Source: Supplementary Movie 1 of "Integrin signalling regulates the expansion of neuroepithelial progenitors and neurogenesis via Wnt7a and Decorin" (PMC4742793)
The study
The authors electroporate integrin beta-1 constructs into the midbrain (mesencephalon) of chick embryos at E2 and test what integrin signalling does to neuroepithelial progenitors and neurogenesis. A constitutively active form (CA*β1) is compared with controls, including human wild-type integrin beta-1 (hWTβ1).

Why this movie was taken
It is the hWTβ1 control for live imaging of CA*β1-expressing tissue. Midbrains were dissected 24–48 h after electroporation, cut through the electroporated area, embedded in collagen and filmed at 37 °C on a spinning-disk confocal (×20 objective). Cytoplasmic GFP, shown in grey, marks electroporated cells and fills the cell body and the apical and basal processes; unlabelled cells are not seen. Single panel: the apical (ventricular) surface is at the bottom, the basal surface at the top. Yellow and orange arrows mark two cells chosen by the authors. Frames are 5 min apart (31 frames, about 2.5 h if none is repeated). Stacks had 140 planes, 0.5 µm apart; whether frames are projections is not stated. No clock or scale bar is visible in the frames supplied.

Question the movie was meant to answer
How do the bodies and processes of control cells behave over time, relative to the apical and basal surfaces?

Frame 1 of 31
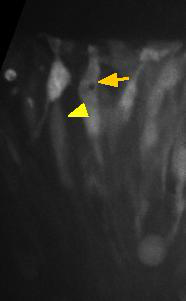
The chick midbrain at this stage is a pseudostratified neuroepithelium: each progenitor spans the wall, with a thin process reaching the basal surface and another anchored by junctions at the ventricle. In such epithelia, nuclei move with the cell cycle, replicating DNA basally and descending to divide apically, while newborn neurons detach apically and settle basally. Integrin β1, paired with an α subunit, binds laminin and other matrix ligands. The wild-type human form here still needs normal activation, so this control shows how cells behave without forced integrin signalling.

At the start, the tissue keeps this radial order. Several GFP-filled somata sit in the basal half, including a bright spindle-shaped one with a short process flaring at the basal surface, and tapering processes extend from them toward the ventricle. Both author-marked cells lie in this region; the arrowhead points to a broad, faint stretch that could be an apical process or a dimmer overlapping cell. Far apically, one cell is round, with slender strands from other cells ending near it. That shape and place suggest mitotic rounding, though cytoplasmic GFP shows no chromosomes, and a dying or detached cell would also be round. A single frame cannot tell progenitors from young neurons, or reveal which way any soma is moving.

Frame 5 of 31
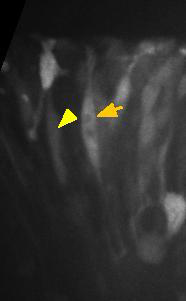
The cell marked by the arrow is moving its soma apically within about 20 minutes, while keeping its connection toward the basal surface. Its swollen region now lies deeper in the wall, and the part left behind has narrowed into a long basal process. This fits a progenitor's nucleus descending before division, which in other neuroepithelia depends on actomyosin or dynein, though GFP shows neither the motor nor the cycle stage.

Its neighbours are not moving together. The bright spindle-shaped soma shifts slightly basally, more than the small tissue drift, and its basal process shortens. As it pulls clear, the arrowhead's faint stretch looks like a separate, dimmer cell, showing little net movement. Near the ventricle, a compact bright soma appears where an elongated one lay more basally, probably another apical descent, although entry into focus is possible. The round apical cell has not divided; the dark space above it could be an unlabelled rounded cell.

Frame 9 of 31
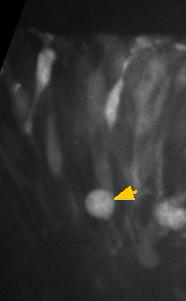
The arrow-marked progenitor completes a rapid apical descent and rounds up, most likely to divide. Its soma shortens into an ovoid behind a thin apical process, becomes nearly spherical within about 10 minutes, then almost stops. Mitotic cells in other neuroepithelia round by stiffening their actomyosin cortex and raising internal pressure. It has not yet split. Strands beneath it still reach further apically; the broad faint band above could be its basal process or another cell.

The compact bright neighbour stays round, then becomes two-lobed roughly parallel to the ventricle, probably starting cytokinesis, though blebbing or overlap is possible. Another spindle-shaped soma descends more slowly, trailing a thin process to the basal surface, while the arrowhead cell barely moves. Descent is therefore asynchronous and varies in speed, as expected if each cell follows its own cycle.

The dim apical cell I considered mitotic has narrowed into a stalked shape without dividing, weakening that reading.

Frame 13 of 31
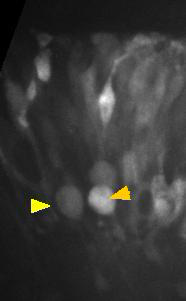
The second author-marked progenitor, the dim cell under the arrowhead, now makes a rapid apical descent. Its slender soma holds its place until about 50 min, then within about 10 minutes travels roughly two soma diameters to lie beside the arrested round cell, swelling and shortening into an ovoid. A long wait followed by a fast run fits directed nuclear transport before mitosis, although GFP cannot identify the motor. The bright spindle-shaped soma with the long basal process does not join it; that cell stays in the basal half and merely shortens.

The first round cell holds its place without splitting, at least 25 minutes after becoming nearly spherical, still compatible with mitosis. Just basal to it, the broad faint band condenses into a separate rounded soma, so it was another cell and not the first cell's basal process. Perhaps it is queuing for apical space, though overlap in depth could stack them.

The two-lobed neighbour does not return to its earlier sphere. It broadens along the ventricle, then parts into two bright bodies, each with an arm pointing basally. This supports cytokinesis followed by two daughters re-extending, with overlap of unrelated cells less likely.

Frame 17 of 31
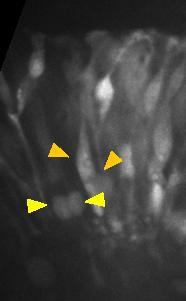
Both marked progenitors now reach the end of mitosis, but at different times. The first, round for roughly 25 minutes, becomes lobed and then elongates within about 10 minutes. Its bright product extends a tapering process basally and moves its soma that way, leaving a beaded stalk that ends in a bright swelling just short of the neighbouring apical endfeet, so it probably stays attached there. A daughter regaining radial polarity this quickly may have inherited the mother's thin basal process, as in mouse cortex (PMC4309187); regrowth is also possible, since human neuroepithelial cells retract and rebuild theirs (PMC5290330).

The authors' paired arrows imply two daughters, but only the bright one is clear. The dim body beside it is very probably not its sister: it was already round while the mother was whole, keeps its lower GFP level, and slips apically as the mother's progeny leave. The sister may lie within the beaded stalk.

The second progenitor becomes spherical, holds still for about 10 minutes, then turns two-lobed with its halves side by side along the ventricle. This fits cytokinesis with a cleavage plane roughly perpendicular to the surface, and strengthens the reading of its rapid descent as premitotic. The daughters' fates remain unknown.

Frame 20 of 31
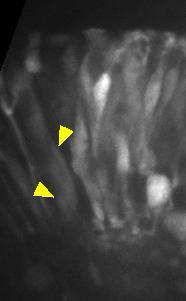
The second progenitor's progeny leave the rounded state and regain radial shape. The paired lobes remain compact and overlapping for about five more minutes; then, by the next time point, a long tapering soma stretches basally from their place, much as after the first division. A faint radial strand was already visible on that path, so a daughter probably re-expanded along a retained basal process, although the strand could belong to another cell. The arrows suggest two daughters one behind the other, but I cannot resolve a boundary.

The first division's bright product keeps moving basally, more slowly, and lengthens. Its stalk can still be followed to a bright apical swelling at the row of endfeet, which supports continued attachment to the ventricle, although part of the stalk could be its sister. The dim neighbouring cell shrinks in outline and then elongates as well, ending about 25 minutes of roundness; whether it divided is not visible.

Nearby, an elongated soma disappears from its place as a large round one appears just apical to it within about five minutes, then stays round. This is probably another rapid premitotic descent, though merging or overlap with the compact cell below is possible.

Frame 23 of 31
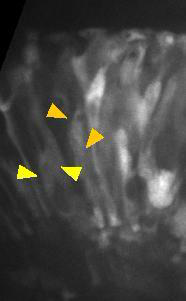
The progeny of both divisions move back from the ventricle as radial cells, the return phase of interkinetic nuclear migration. The first division's product shifts basally by only part of a soma length in 15 minutes, more slowly than the premitotic descents, and leaves a slender stretch toward the ventricle. In other neuroepithelia this return can be partly passive, with crowding by descending neighbours, but these frames cannot separate that from active transport. The second pair's long soma also drifts basally, then broadens and fades, perhaps leaving the imaged depth. The authors' arrows now flank it side by side, but I still cannot resolve two daughters.

The large, bright round cell keeps its apical place but turns broader and irregular, with two basal corners. This fits early cytokinesis or post-mitotic re-extension, though overlap remains possible.

The bright spindle-shaped soma with the long basal process stays basal, and the thin process running from its apical tip can now be traced to a swollen ending in the row of endfeet. If they are one cell, it has not detached from the ventricle.

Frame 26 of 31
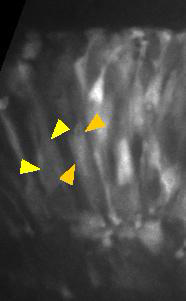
The large round cell near the ventricle gives up its compact shape within about five minutes, which fits mitotic exit after its apparent premitotic descent. Its bright body breaks into dimmer, irregular arms bordering a dark round space, probably an unlabelled rounded neighbour. A smaller soma then remains with a thin process running basally, while a blocky body brightens just apical to it. These could be two daughters, one re-extending and one still apical. I see no cleavage furrow, so the apical body may be another cell arriving or coming into focus.

Both authors' pairs remain radially elongated, and their basal return has stopped. The first pair's soma even slips apically by about a quarter of its length, which shows that the return is not a steady run. The second pair's broad soma now forks apically into two tapering points, as two overlapping sisters with separate apical processes would, though I cannot trace either process to the ventricle. Their fates stay open.

The bright spindle-shaped soma seems to lengthen apically, then appears as a short bright body with a dimmer swelling beneath. That swelling may be an overlapping cell. It lies over the top of the thin process to the ventricle, which was already there before the swelling appeared, so either cell could own it.

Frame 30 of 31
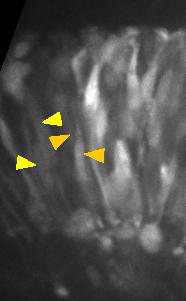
Rounding at the ventricle continues while the authors' marked cells stay extended. The blocky apical body smooths into a sphere over about 20 minutes and neither divides nor moves basally. This fits another progenitor entering mitosis and weakens my suggestion that it was a re-extending cell's sister. However, it lies level with or beyond the neighbouring endfeet, whereas both marked mothers rounded just basal to them, so rounding before extrusion is a serious alternative. The smaller soma above it slims, tapering toward the ventricle. A second apical body also looks rounder.

One marked pair resolves into a slim soma beneath a fine basal strand, having slipped a little further apically rather than resuming its return. The authors' arrows point separately to strand and soma, but I still see no boundary between daughters. The other pair remains a faint column, so fates stay open.

The bright spindle-shaped cell lengthens again without migrating, and its dimmer swelling separates sideways, favouring two overlapping cells; which owns the apical process remains unclear. Nearby, an elongated soma gains a broad apical extension within the last five minutes, possibly starting descent, although a dim cell already lay there.

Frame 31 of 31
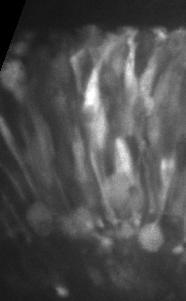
Control progenitors keep cycling to the end of the movie. Near the ventricle, a dim, diffuse body becomes a clear sphere, probably another progenitor rounding for mitosis, although it may simply have come into focus. The brighter apical sphere stays round and undivided, so whether it is in mitosis or being extruded remains open.

The marked cells' progeny remain radial and away from the ventricle. One pair still forms a slim soma under a fine strand; the other is a clearer, long column, better explained by focus than by migration. I cannot separate sisters or assign fates.

Beneath the bright spindle-shaped cell, the dimmer swelling broadens and runs into the thin process to the ventricle. The same process ran from the spindle-shaped cell's own apical tip before the swelling appeared, so the overlap now hides its owner and does not show that the spindle-shaped cell has let go.

Overall, these control cells show asynchronous rapid descents, apical rounding and a slower, halting basal return, as in normal interkinetic nuclear migration, with no clear detachment from the ventricle.

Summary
The chick midbrain at this stage is a pseudostratified neuroepithelium in which progenitors normally move their nuclei apically to divide and basally afterward. GFP shows this cycle through soma movements, without marking nuclei directly. The first marked progenitor descends slowly until about 20 min, then drops more than two soma diameters in 10 minutes. It is nearly spherical from about 30 to 60 min, becomes lobed at 65 min, and its bright product has re-extended basally by 75 min. The second, the dim cell under the arrowhead from the start, descends about two soma diameters between 50 and 60 min, rounds, becomes two-lobed by 80 min and radial by 90–95 min.

Both sets of progeny then move basally until about 110–115 min. The first pair's soma afterward slips apically by about half its length, while the second stays away from the ventricle. Neighbours round at different times, so the cells are not synchronised; one appears to divide and re-extend two daughters between about 40 and 75 min. The tissue keeps its radial order, though tracking is limited by overlap and focus.

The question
The movie answers partly. Control somata descend apically, round near the ventricle, then return to a radial shape with their bodies away from it. Frames 1, 5 and 9 show this for the first cell up to rounding, and frame 17 its exit; frames 9, 13, 17 and 20 show the second cell. Frames 23–31 show progeny staying radial, with no clear detachment from the ventricle.

Processes are less certain. Basal processes are often visible. The first division's bright product can be followed through a stalk to a swelling at the row of endfeet until about frame 20, so apical attachment is likely; after that it is hidden by overlap. The second pair's soma forks apically around frames 24–25, suggesting two sisters, but neither pair is fully resolved. Fates are unknown. One control movie cannot show what CA*β1 changes.

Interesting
1. Apical descent is fast and direct, whereas basal return slows, stops and can reverse. Active transport may drive descent, with crowding contributing to return. In zebrafish retina, brief directed apical runs before mitosis likewise punctuate otherwise random movement (PMC2791877). I am fairly confident of the difference in these cells, not of the cause. Nuclear and cell-cycle reporters, with acute myosin or dynein inhibition, would test it.

2. The second division's progeny extend basally within about five minutes, where a faint strand was already visible (frames 17–20). A daughter may reuse the mother's basal process, as in mouse cortex (PMC4309187), although human neuroepithelial cells retract and regrow theirs (PMC5290330). I am moderately confident of the timing, less of inheritance. Sparse membrane labelling or photoconversion of the process before division would show it.

3. A dimmer neighbour rounds while stacked just basal to the first mitotic cell, then slips toward the ventricle as that cell leaves (frames 12–18), before elongating. It was round before the first division, so it is very probably not a sister. Perhaps progenitors wait for apical space, so that even control cells can round briefly away from the surface. My confidence is low, since overlap in depth could stack them and I did not see it divide. Chromosome and membrane reporters tracked through depth, with unlabelled cells counterstained, would test it.

